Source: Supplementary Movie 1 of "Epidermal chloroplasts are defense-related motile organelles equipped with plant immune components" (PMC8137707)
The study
The authors inoculate Arabidopsis cotyledons with fungi, mostly species not adapted to this plant, and examine the small chloroplasts of the leaf epidermis and plant resistance to fungal entry. These fungi try to enter through appressoria, dome-shaped cells darkly pigmented with melanin.

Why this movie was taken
It follows epidermal chloroplasts over time in living tissue, where most of the other data are still images. The plant is the pen2-1 mutant, which lacks the PEN2 myrosinase, part of an antifungal defense pathway. It was inoculated with the nonadapted fungus Colletotrichum orbiculare and filmed 2 days later by confocal microscopy; the methods describe mounting cotyledons with the inoculated surface facing the objective. Single panel: red is chlorophyll autofluorescence, marking chloroplasts; grey is the transmitted-light view of plant and fungus. No fluorescent protein is mentioned. There are 45 frames; no clock or scale bar is visible in the two frames checked, and the frame interval is not given in the text available.

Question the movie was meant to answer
How do the epidermal chloroplasts behave over time in inoculated tissue, and where are they relative to the fungal cells?

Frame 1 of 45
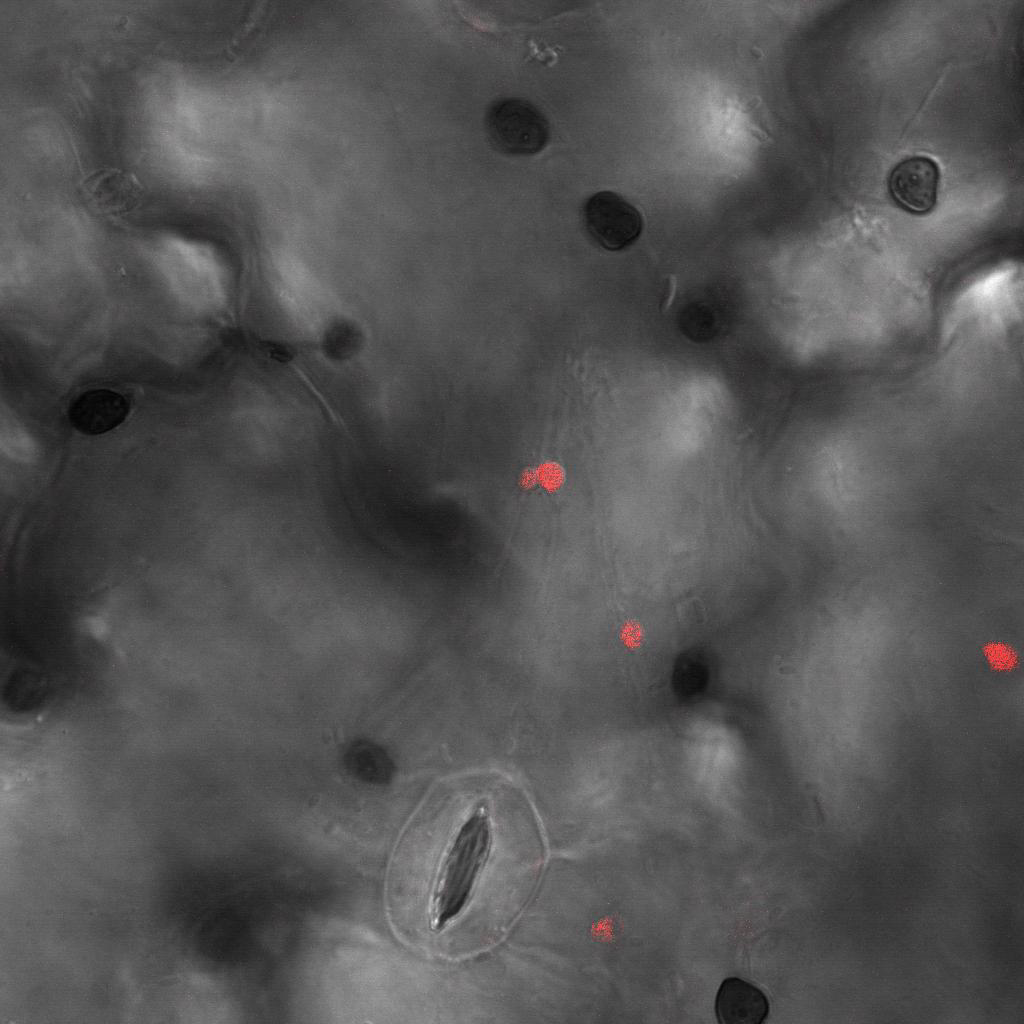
The living leaf surface here is an Arabidopsis epidermis answering a fungal entry attempt, and its sparse, small chloroplasts sit high in their cells. In unchallenged pavement cells these chloroplasts usually lie along the bottom and side walls. Under Colletotrichum appressoria that form a penetration peg, some emerge beneath the outer wall, the epidermal chloroplast response (PMC8999904). C. orbiculare triggers it in pen2 but not in wild type, yet still fails to invade pen2 alone, so the response probably backs up the missing PEN2 pathway. CHUP1 and JAC1, which act in actin-based chloroplast positioning, also regulate it (PMC8999904). The movie asks how such chloroplasts move once at the surface, and whether any gather at the fungus.

At two days, about ten dark appressoria are scattered over the epidermis around a stoma, and no invasive hypha is evident inside a plant cell. A few chloroplasts give chlorophyll signal: a larger one touching a smaller one, and a few others apart. The guard cells show almost none, so the optical section is probably shallow, which fits a surface position. Faint lines beside the central chloroplasts are probably cytoplasmic strands, crossing or lining the vacuole, and possible tracks. None of the chloroplasts in focus touches an appressorium; the closest is separated by little more than its own width. A single frame cannot show whether they are moving or when they rose.

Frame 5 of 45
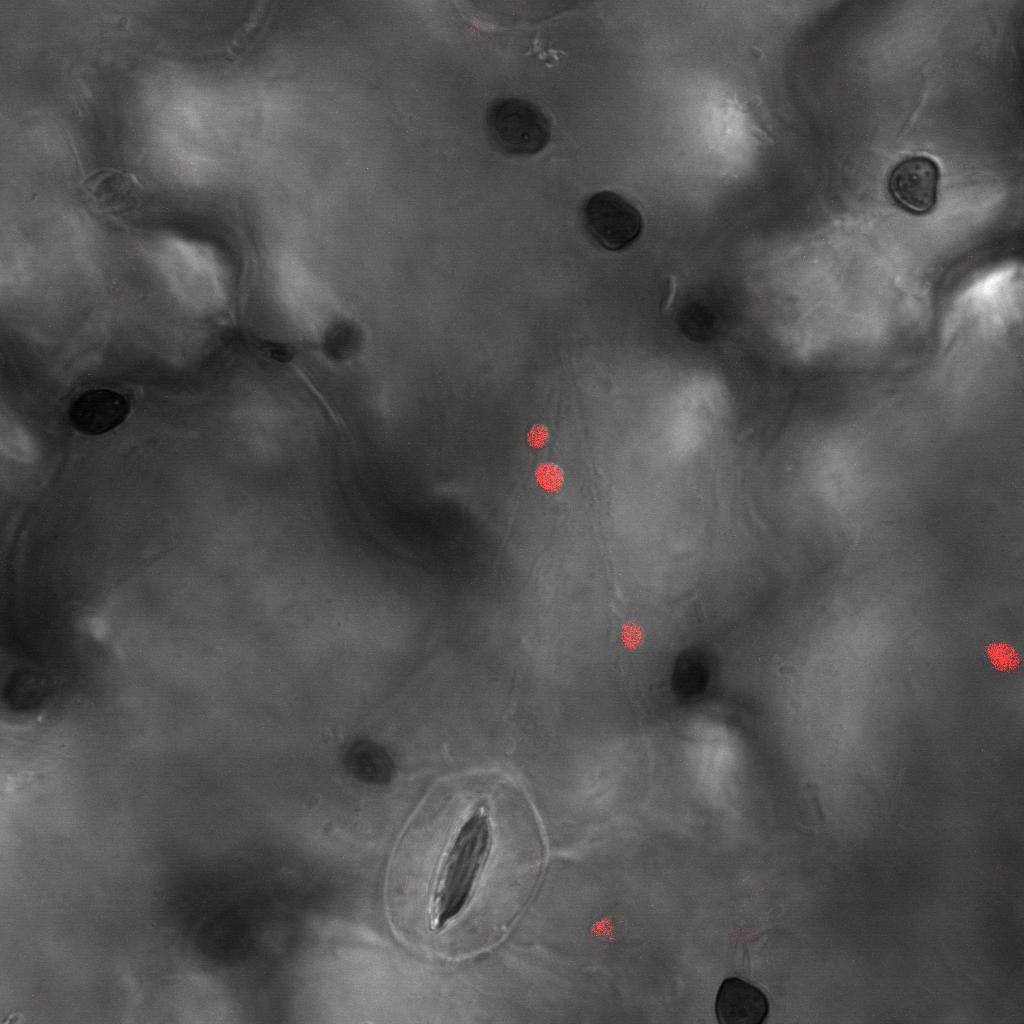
The epidermal cell is moving one chloroplast independently of its neighbours. The smaller chloroplast of the central pair slides around the flank of the larger one, pulls away until a clear gap opens, and slows sharply in the last step. The larger partner and the other chloroplasts barely shift, so neither tissue drift nor bulk flow of the whole cytoplasm explains it. The two were therefore probably separate organelles in contact, rather than one dividing. The mover's chlorophyll disc also grows fuller, probably because it shifts in depth into the optical section.

Its path runs roughly along the faint strands, which change shape and lose a granular clump at one end, so the cytoplasm around it is active. Actin-based transport, or local streaming that carries this chloroplast while others stay anchored, would fit; the movie labels neither. The appressoria are unchanged, and the chloroplast remains far from any of them, so this short move does not yet show attraction to the fungus.

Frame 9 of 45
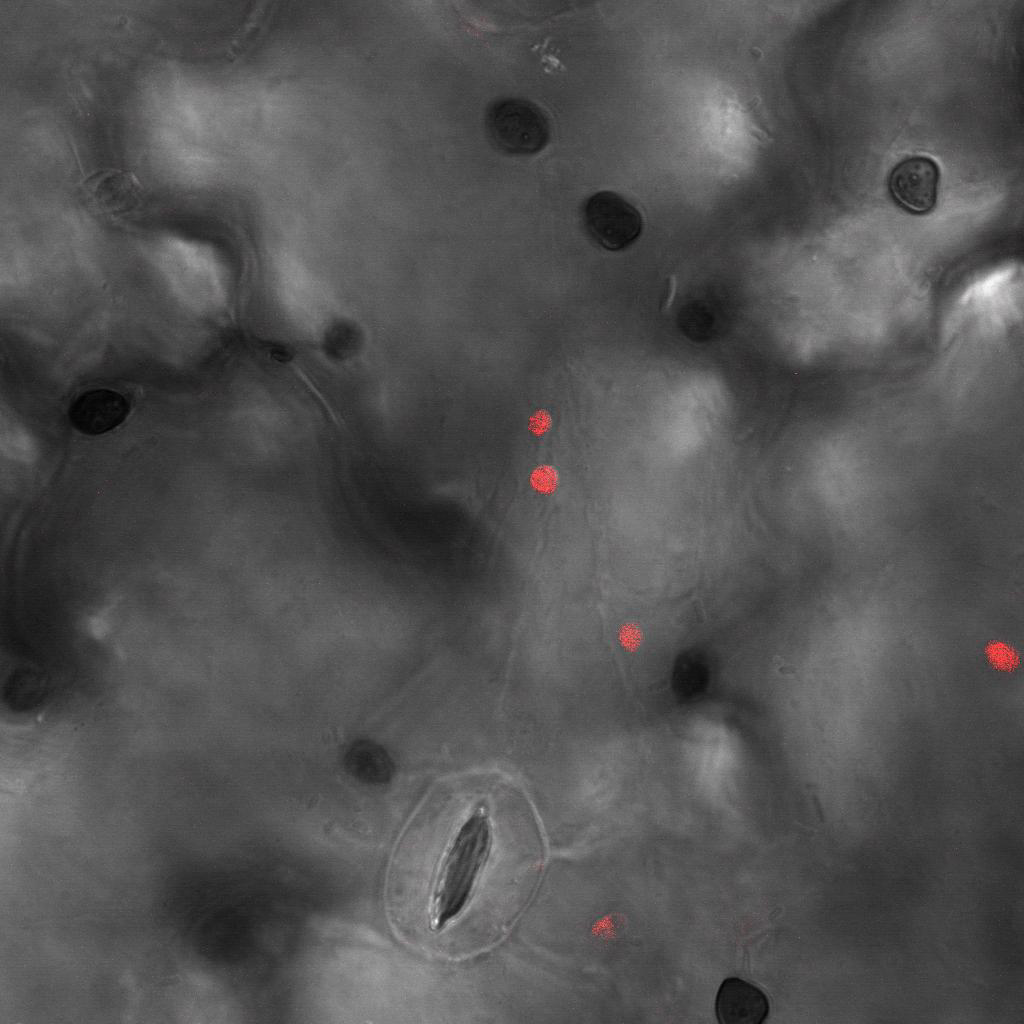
The epidermal cell keeps shifting its central chloroplasts, but now by slow creep. The smaller one gains a little over half its own diameter, moving further from its larger partner. The partner edges sideways by much less, bringing the two nearly into line along the faint strands and widening the gap. Continued separation strengthens the view that these are distinct organelles.

The chloroplast nearest an appressorium hardly moves, even as a strand beside it bends and straightens. Remodelling of the cytoplasm is therefore not enough to carry every chloroplast; this one may be tethered to cortical actin or the plasma membrane, or simply lie outside the moving strand. The creeping chloroplast could be on a slower actin track or drawn along as its strand changes shape. It remains many chloroplast widths from any appressorium, and the appressoria look unchanged, so the movement still gives no evidence of recruitment to the fungus.

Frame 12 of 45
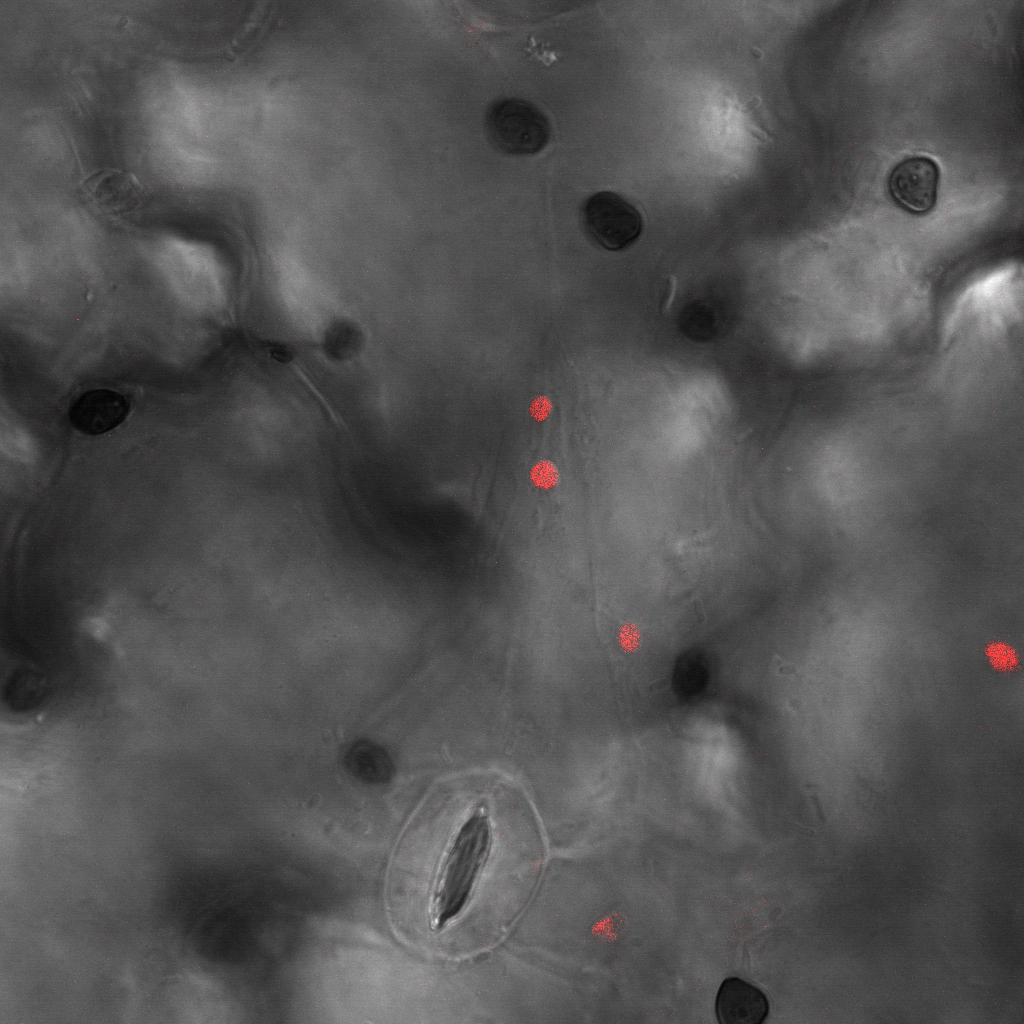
The epidermal cell now carries both central chloroplasts the same way along one cytoplasmic route. The smaller leads, moving slowly at first and then faster, and covers just over half its diameter. The larger starts later and moves only about a seventh of its own, so the gap still widens. A shared direction at unequal speeds fits two organelles linked to the same strand or actin bundle with different drag or attachment; streaming past a more firmly held larger chloroplast would look similar.

Ahead of the leader, a thin line has become visible in line with its path, extending between the two appressoria beyond. It is probably a cytoplasmic strand newly formed or shifted into focus, and would offer a track. A granular patch also appears in the neighbouring cytoplasm, while the chloroplast nearest an appressorium stays put. The leader's route now shortens its distance to those two appressoria, but it remains many chloroplast widths away, so following a strand explains the movement as well as attraction does.

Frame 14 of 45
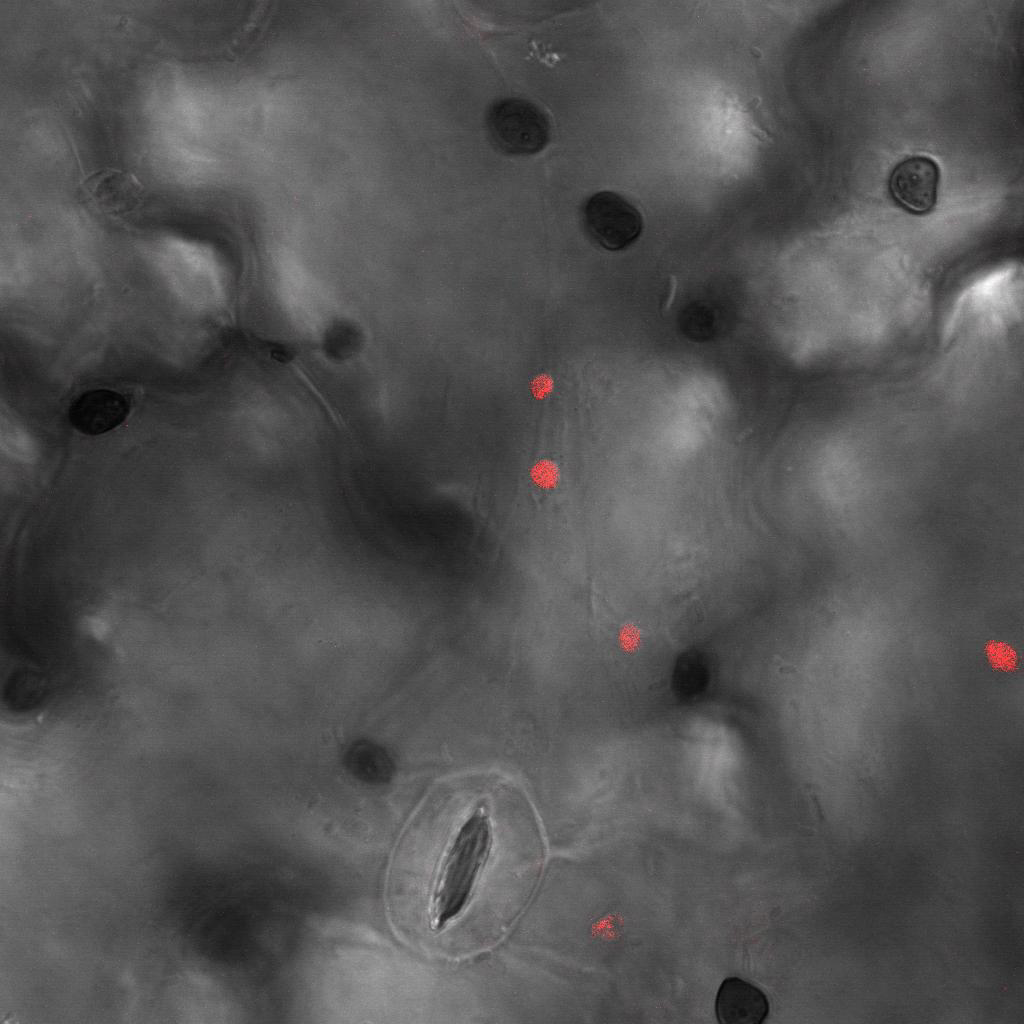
The epidermal cell now transports only the leading chloroplast, which advances by a little under one of its own diameters in two nearly equal steps, quicker than its earlier creep. The larger chloroplast has essentially stopped, so the gap between them widens again. This weakens the idea that both ride one moving strand: the leader is probably coupled individually to an actin track, or carried by a narrow stream, while the larger one is held more firmly.

The leader follows the line of the thin strand seen ahead of it, which supports that strand as its route, although the strand becomes fainter by the end. Fine parallel strands remain in the space between the two chloroplasts, and the granular patch in the nearby cytoplasm changes shape and then fades, by dispersing or leaving focus. The leader is still several diameters short of any appressorium, and the appressoria are unchanged, so directed travel is clear but recruitment to the fungus is not.

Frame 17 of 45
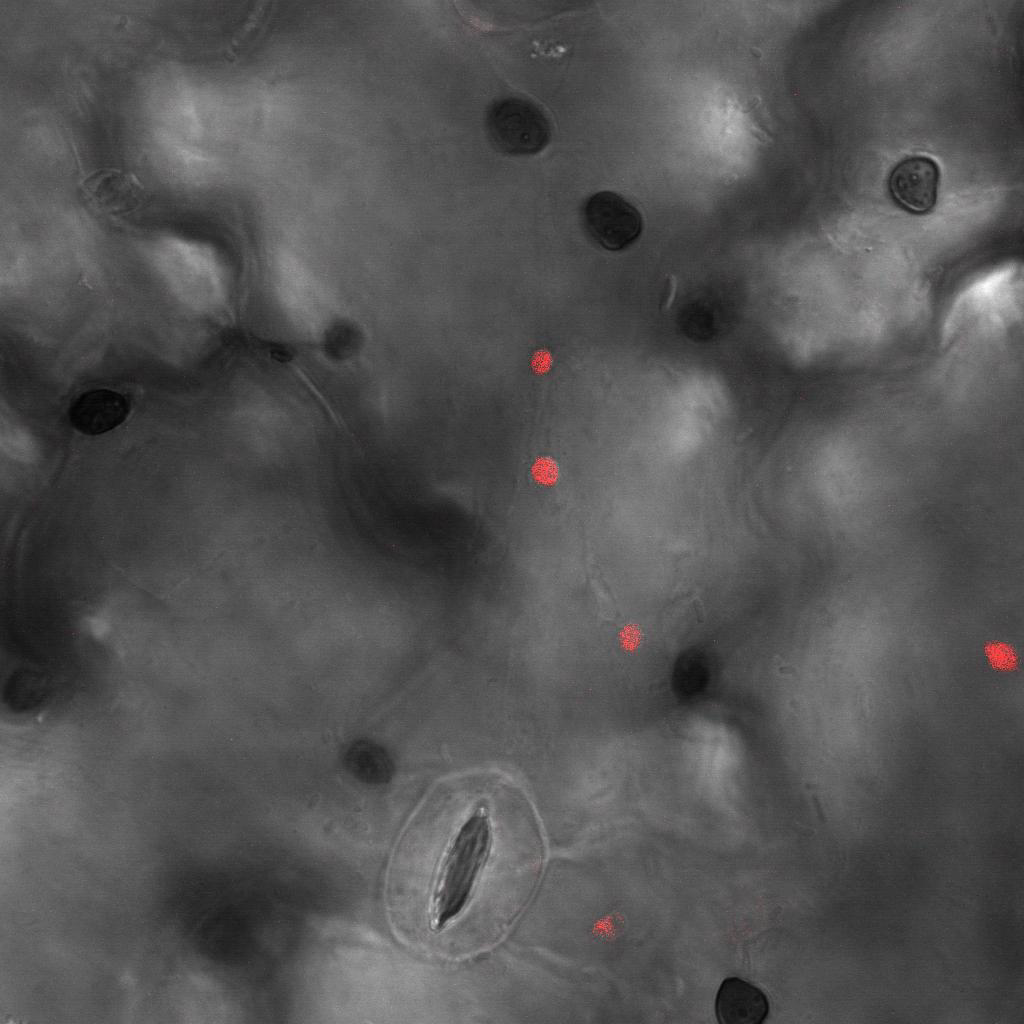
The epidermal cell keeps carrying the leading chloroplast along the same straight route, but transport is slowing. It covers about one diameter over three steps, the last clearly the shortest, where the previous interval gave nearly as much in two. The larger chloroplast follows by only about a tenth of its diameter, so the gap still widens. Faint lines now link the two, probably the edges of one cytoplasmic strand. Such a straight course supports an actin-lined track, with the leader better coupled to it; a narrow stream remains possible.

Beside the third chloroplast, a strand bends and sharpens while the organelle stays put, again suggesting anchorage. Granular material also appears in cytoplasm near another appressorium by the end, probably streaming past or rising into focus; it is too brief to call a defensive aggregation. The leader is still roughly five diameters from the edge of the nearest appressorium, so approach continues without evidence that the fungus directs it.

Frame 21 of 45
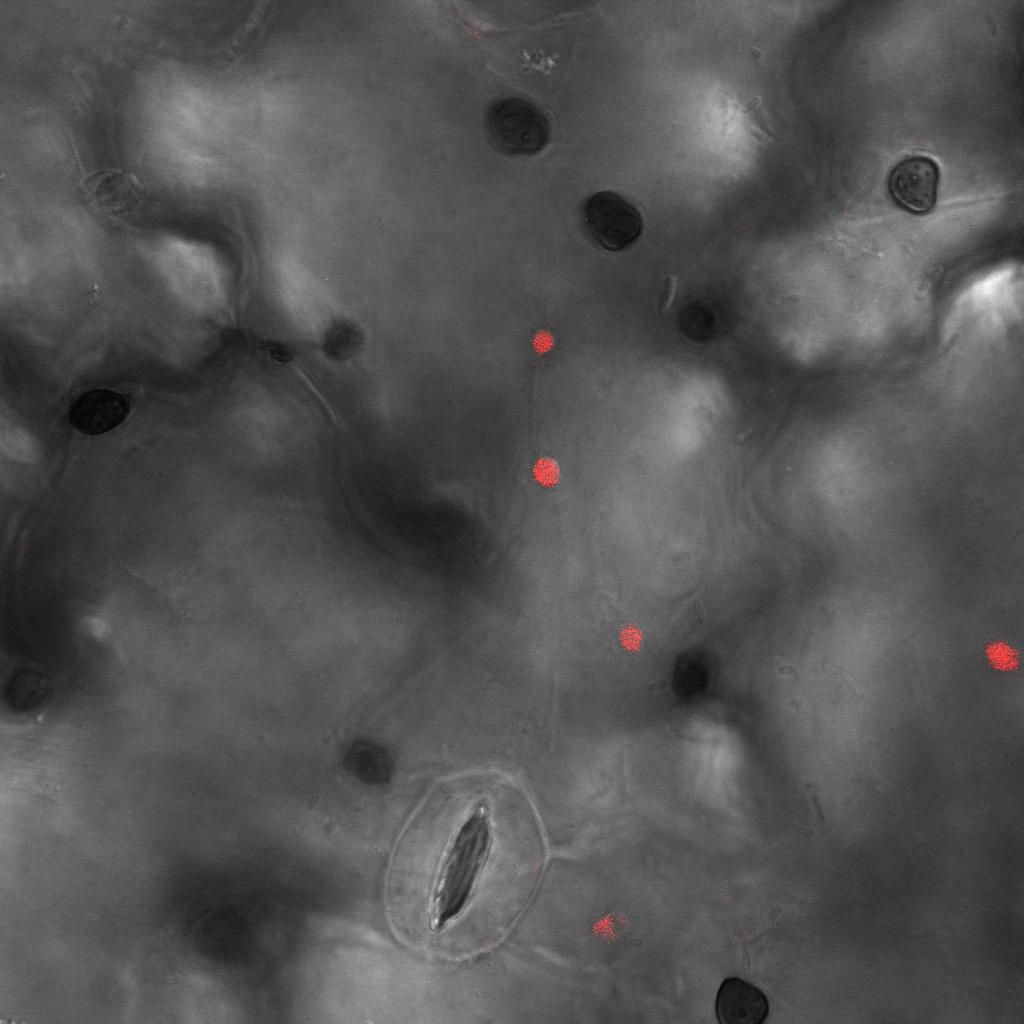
The epidermal cell transports the leading chloroplast in a stop-and-go manner: it almost pauses, makes its largest advance, then slows again, covering about four-fifths of its diameter in four steps. Its chlorophyll signal dips by about a fifth and then largely recovers while the larger chloroplast stays bright and still, so the leader probably also moves slightly in depth. A steady stream should not stall and restart its cargo like this, so intermittent coupling to actin is more likely, though fluctuating flow could do the same. A fine, straight line now trails from the leader back toward its former partner, slightly to one side of both. It is probably the strand that carried the leader.

Elsewhere, the strand beside the third chloroplast fades while that organelle stays put, and a new strand appears under a paler appressorium in another cell. Both show active cytoplasm, but focus changes could contribute. The leader is now a little over four diameters from the edge of the nearest appressorium. It keeps to its line rather than turning toward that one, so its approach still does not establish recruitment.

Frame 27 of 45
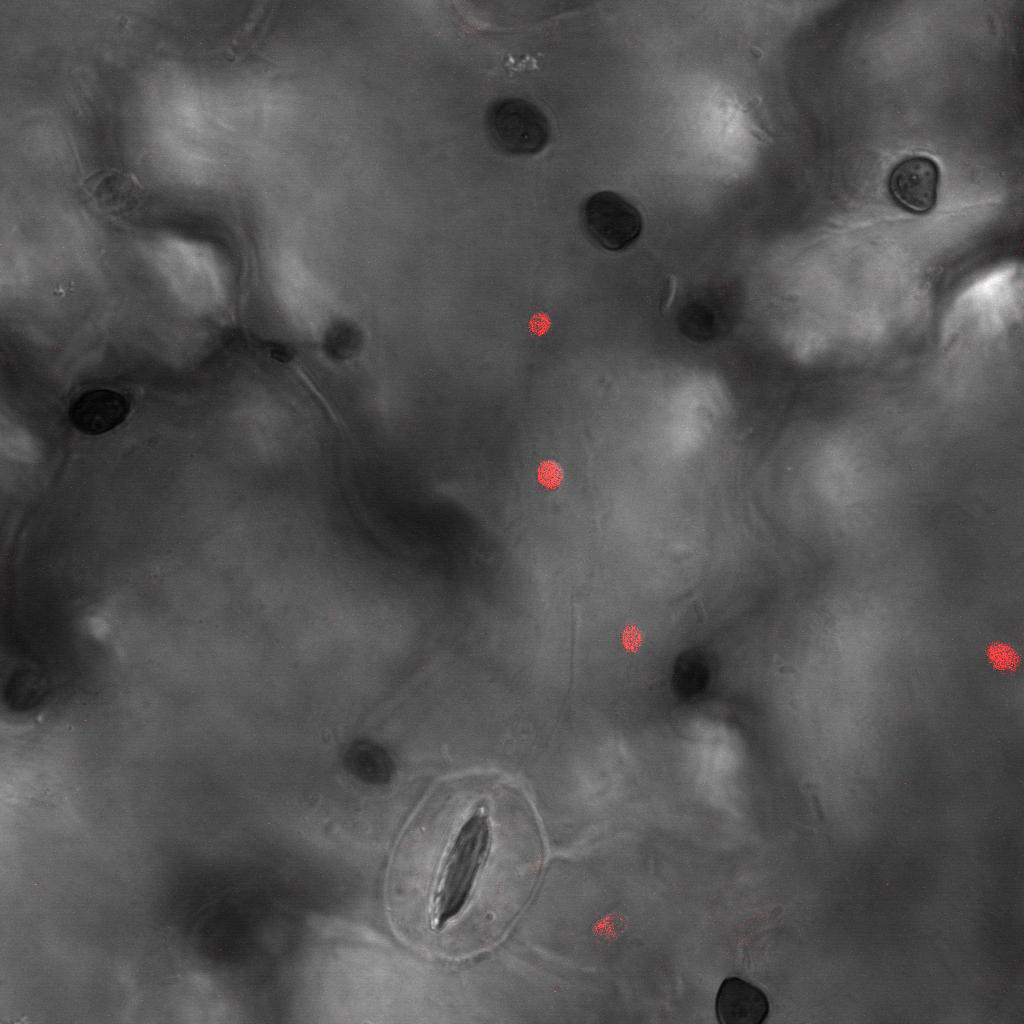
The epidermal cell now reverses its leading chloroplast before sending it forward again. The chloroplast slips back by about a quarter of its diameter, with each step smaller than the last, and halts. It then advances in lengthening steps, for a net gain of about seven-tenths of a diameter. This makes steady one-way streaming still less likely. The decelerating slip could be recoil of a stretched strand or tether after the chloroplast lost its grip on actin, or a brief pull along oppositely oriented filaments; a local reversal of flow would look similar.

The larger chloroplast edges sideways and slightly backward by only about a tenth of its diameter, so it remains restrained, while the third stays put. The strand trailing the leader fades as another sharpens behind the larger chloroplast, through remodelling or a focus change. The leader ends about four diameters from the nearest appressorium, but its retreat shows that the approach is not a steady pull toward the fungus, and recruitment remains unproven.

